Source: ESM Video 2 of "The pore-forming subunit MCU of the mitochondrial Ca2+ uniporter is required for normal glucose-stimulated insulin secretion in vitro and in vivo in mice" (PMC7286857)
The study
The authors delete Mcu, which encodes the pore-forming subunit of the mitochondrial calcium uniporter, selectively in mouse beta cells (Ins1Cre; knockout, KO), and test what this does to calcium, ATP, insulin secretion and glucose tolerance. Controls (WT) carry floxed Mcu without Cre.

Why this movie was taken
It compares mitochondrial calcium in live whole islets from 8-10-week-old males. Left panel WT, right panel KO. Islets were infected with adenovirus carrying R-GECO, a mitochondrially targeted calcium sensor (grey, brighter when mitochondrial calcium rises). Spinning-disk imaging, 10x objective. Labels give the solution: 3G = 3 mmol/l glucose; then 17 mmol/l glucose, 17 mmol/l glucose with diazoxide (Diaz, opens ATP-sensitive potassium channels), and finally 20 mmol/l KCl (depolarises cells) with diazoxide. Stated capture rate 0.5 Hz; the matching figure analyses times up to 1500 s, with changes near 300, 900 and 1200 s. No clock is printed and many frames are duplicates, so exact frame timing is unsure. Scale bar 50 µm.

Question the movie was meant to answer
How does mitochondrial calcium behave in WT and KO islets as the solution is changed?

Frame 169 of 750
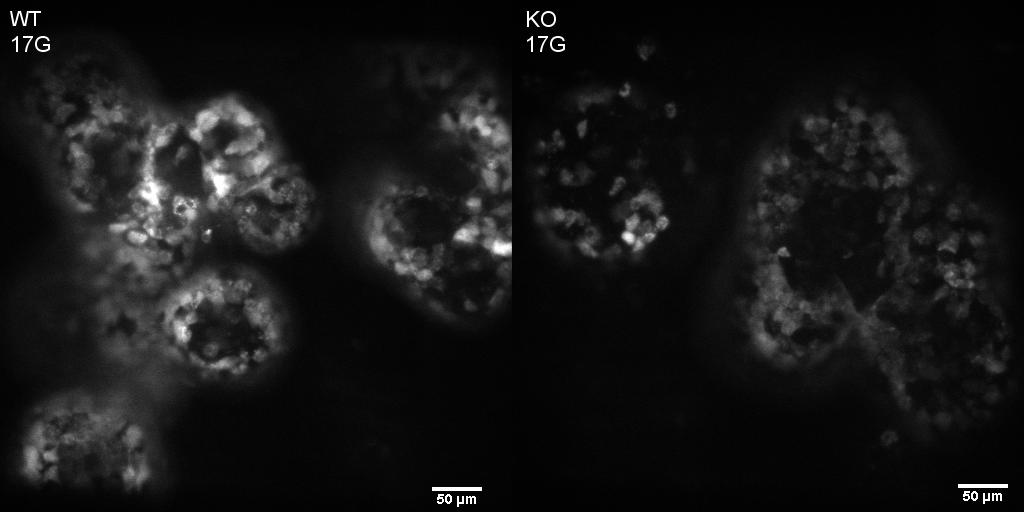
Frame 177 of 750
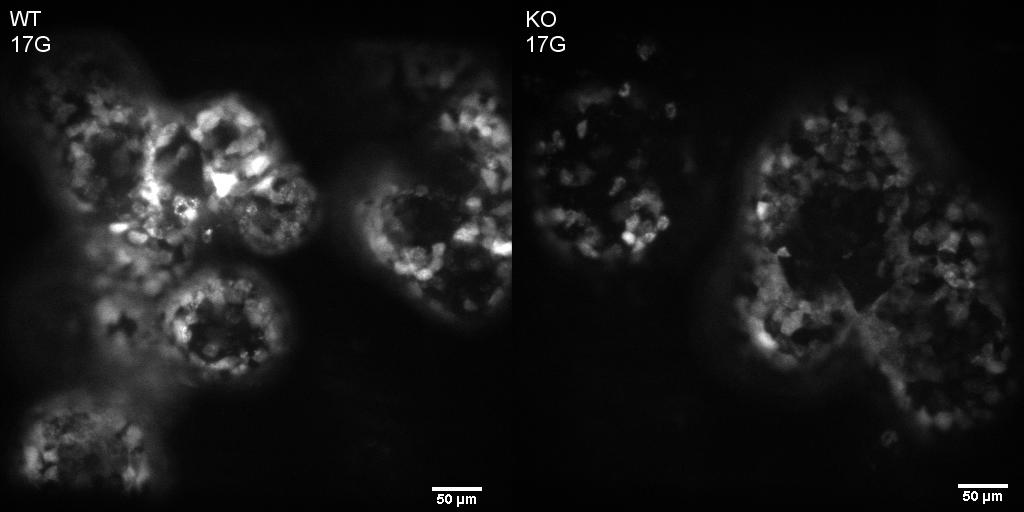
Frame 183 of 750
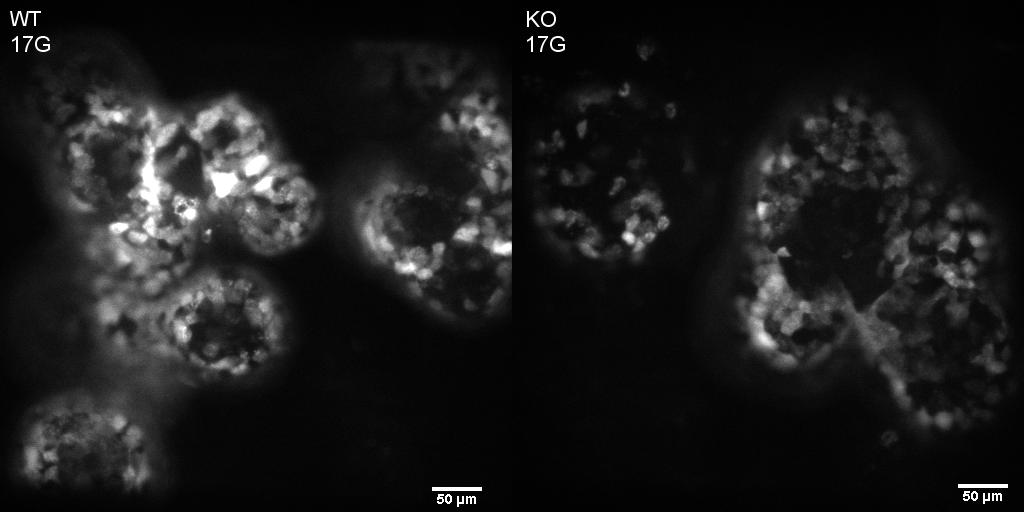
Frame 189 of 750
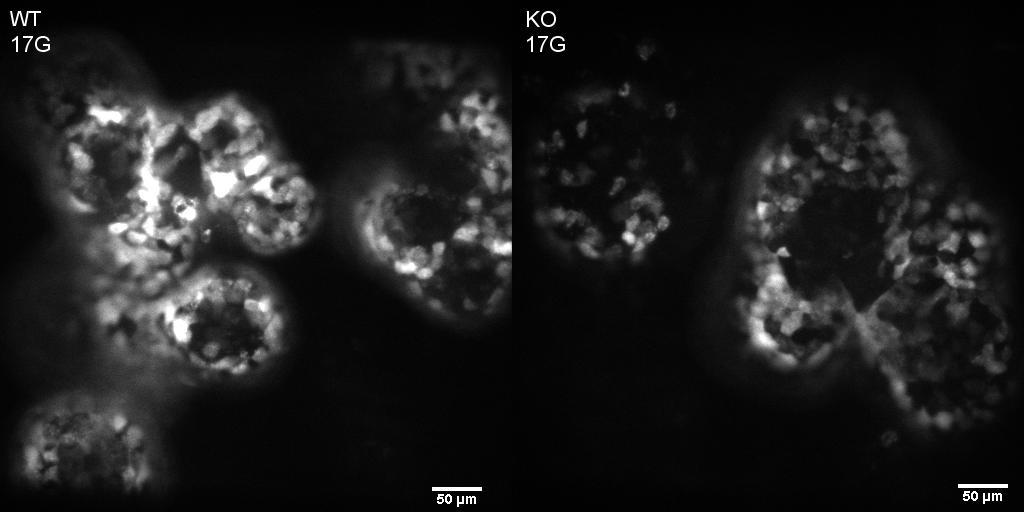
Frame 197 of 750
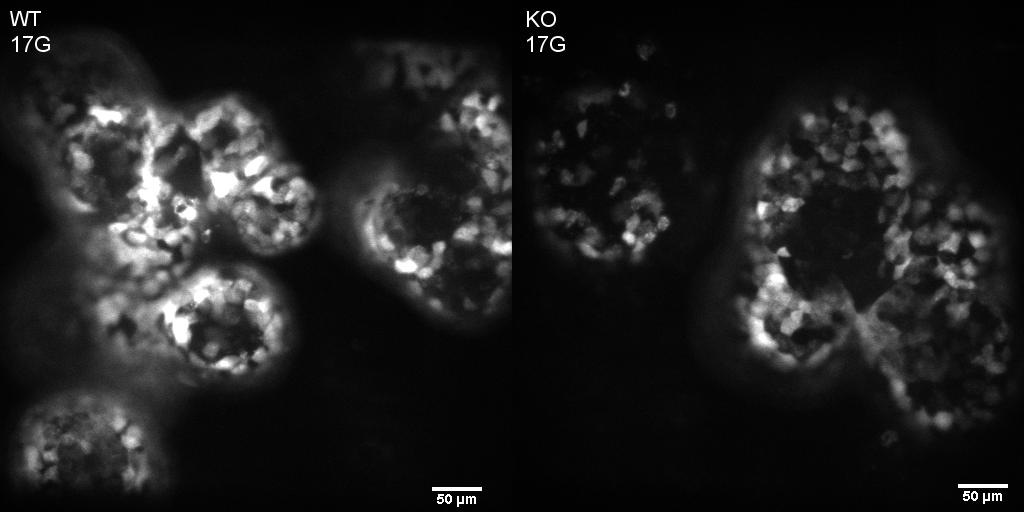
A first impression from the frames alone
Loaded cells look filled throughout, raising the possibility that some sensor reports cytosolic calcium. Seen: some cells have granular or ring-like signal with a dark centre at rest, but many strong responders look uniformly filled at the glucose peak. Established: matrix-only sensor should spare the nucleus, whereas untargeted sensor would fill it and follow cytosolic calcium. Inference: a poorly targeted fraction could produce normal-looking KO responses without uptake. Display saturation and out-of-focus light at 10x could also fill the centre. The notes did not consider this.

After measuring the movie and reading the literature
Filled-looking cells do not prove sensor leakage
Islet cells that brighten after glucose look evenly filled, but none of 132 measured cells dimmed as strongly as a cell-body calcium dye when diazoxide was added, so sensor leaking out of mitochondria can explain at most a minor part, which this low-power movie can neither show nor exclude.

The deciding tests cannot be run here: there is no nuclear or mitochondrial marker, high-magnification view or membrane-potential collapse. What follows limits the idea but does not settle it.

A sensor confined to mitochondria should leave the nucleus dark. The first reader saw cells that look evenly filled at the glucose peak and asked whether some sensor sits in the cytosol.

The appearance is real. Knockout cells that are granular or rim-bright at rest become smooth around frames 183-219 and granular again under diazoxide. The brightest wild-type cells must be set aside, since 24 of 83 contain clipped pixels, against 6 of 80 knockout cells.

I measured how much of each cell's resting pattern survives brightening. In knockout cells retention falls from 0.91 to 0.76 (61 cells), declining in 45 of 61; in wild type from 0.88 to 0.78, in 34 of 49. Simulated rises in the same cells show the measure can detect filling: a fully diffuse rise would give 0.48 in knockout cells and a 25% diffuse rise 0.80. So the typical rise mostly follows the resting pattern, with a smooth part of roughly 25-35%. Individual cells vary: 26 of 61 knockout cells lie nearer the diffuse extreme. Simultaneous knockout non-responders keep 0.91 (30 cells), so global defocus is not the whole cause. Light from neighbouring cells is plausible at 10x, NA 0.3-0.5, but my test in the sparse islet was contradictory (0.64 in 10 cells, 0.92 in 14, depending on selection).

Kinetics speak more clearly against a dominant cytosolic pool. Under the same solutions, none of 74 knockout and none of 58 wild-type R-GECO cells fell with diazoxide as much as even the lower quartile of Cal-520 cells; 4 and 2 matched on KCl. Yet 71 of 74 knockout cells do fall somewhat. Linear scaling permits a cytosol-like share of about 19-31% of the knockout rise, a rough ceiling given different islets and sensors and an unstable baseline. Matrix calcium would also respond this way, and cells that filled most were not more cytosol-like.

The paper's Fig. 2 and ESM 1 contain no R-GECO localisation control that I found. The nearest paper, PMC3400633, checked overlap for another probe and used doubled targeting, so the concern is familiar. Separately, measured from its pre-response trough the knockout rise is about as large as wild type here.

Seen: filled look, mostly preserved pattern, weak diazoxide and KCl effects. Untested: where the sensor is and why the remainder is smooth. These counts cover one R-GECO movie only.

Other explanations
(1) Minor cytosolic/nuclear sensor pool (about 30%). For: pattern loss equal to a 25-35% diffuse share in KO; linear kinetic ceilings of 0.07/0.36=19%, 0.14/0.51=27% and, as a share of the pre-diazoxide level above rest, 0.29/0.94=31%. Adenoviral expression at MOI 100 (stated for dissociated cells). Against: no cell-by-cell link between filling and cytosol-like kinetics; true matrix calcium also falls and rises with cytosolic calcium, so these responses are not specific. Not excluded.
(2) Dominant cytosolic sensor (about 3%). Against: 0 of 132 cells have a Cal-520-like diazoxide fall; fully diffuse simulation gives 0.48, observed 0.76.
(3) Uneven mitochondrial uptake, swelling or movement (about 7%, together with other causes): not separable from blur here.
(4) Focus or drift as contributor: WT drifts about 4.5 px, KO about 1.5 px over the film; WT non-responders lose some pattern too (0.91 to 0.85).
A KO rise does not itself require leakage: MCU-independent uptake, unrecombined cells or R-GECO pH sensitivity are untested alternatives.

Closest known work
Nearest: PMC3400633 (opened, passages), same group's line of work, single beta cells, mitochondrial pericam. It shows MitoTracker co-localisation and says two tandem targeting repeats were used to improve targeting efficiency, so incomplete targeting is a recognised concern; it also finds mitochondrial calcium peaks later than cytosolic (134 vs 47 s). Differs: another sensor, dissociated cells, MCU silenced. Left as new: only a rough ceiling for one movie.
PMC3631125 (opened): mitochondrial pericam with Fura Red; no mis-targeting statement in passages read.
PMC8163986 (opened): mito-case12/Rhod2, punctate loading shown; MICU2.
PMC4214425 (opened): mito-LAR-GECO1.2 in neurons, nucleus marked.
PMC7029041 (opened): red CEPIA with MitoTracker overlap and Cal-520 in HeLa.
Searches in checks found no paper testing R-GECO leakage in these islets.

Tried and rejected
Whole-film pattern correlation: falls with drift. Granule-minus-hole contrast: biased by regression to the mean and cell edges. Slope of change on resting intensity: pointed toward filling (KO 0.42, WT 0.47; KO resting decline 1.28 as control) but exaggerates slight blur; replaced by retention with pre-rise, non-responder and simulated controls. Its diazoxide-fall values (KO 0.90, WT 1.28) and KCl values (KO -0.27, WT 0.59, very wide) were too noisy to use. Cell-by-cell link of filling to kinetics: none. Sparse-islet test of stray light: contradictory between selections. Nucleus-versus-ring traces: not possible without a nuclear marker.

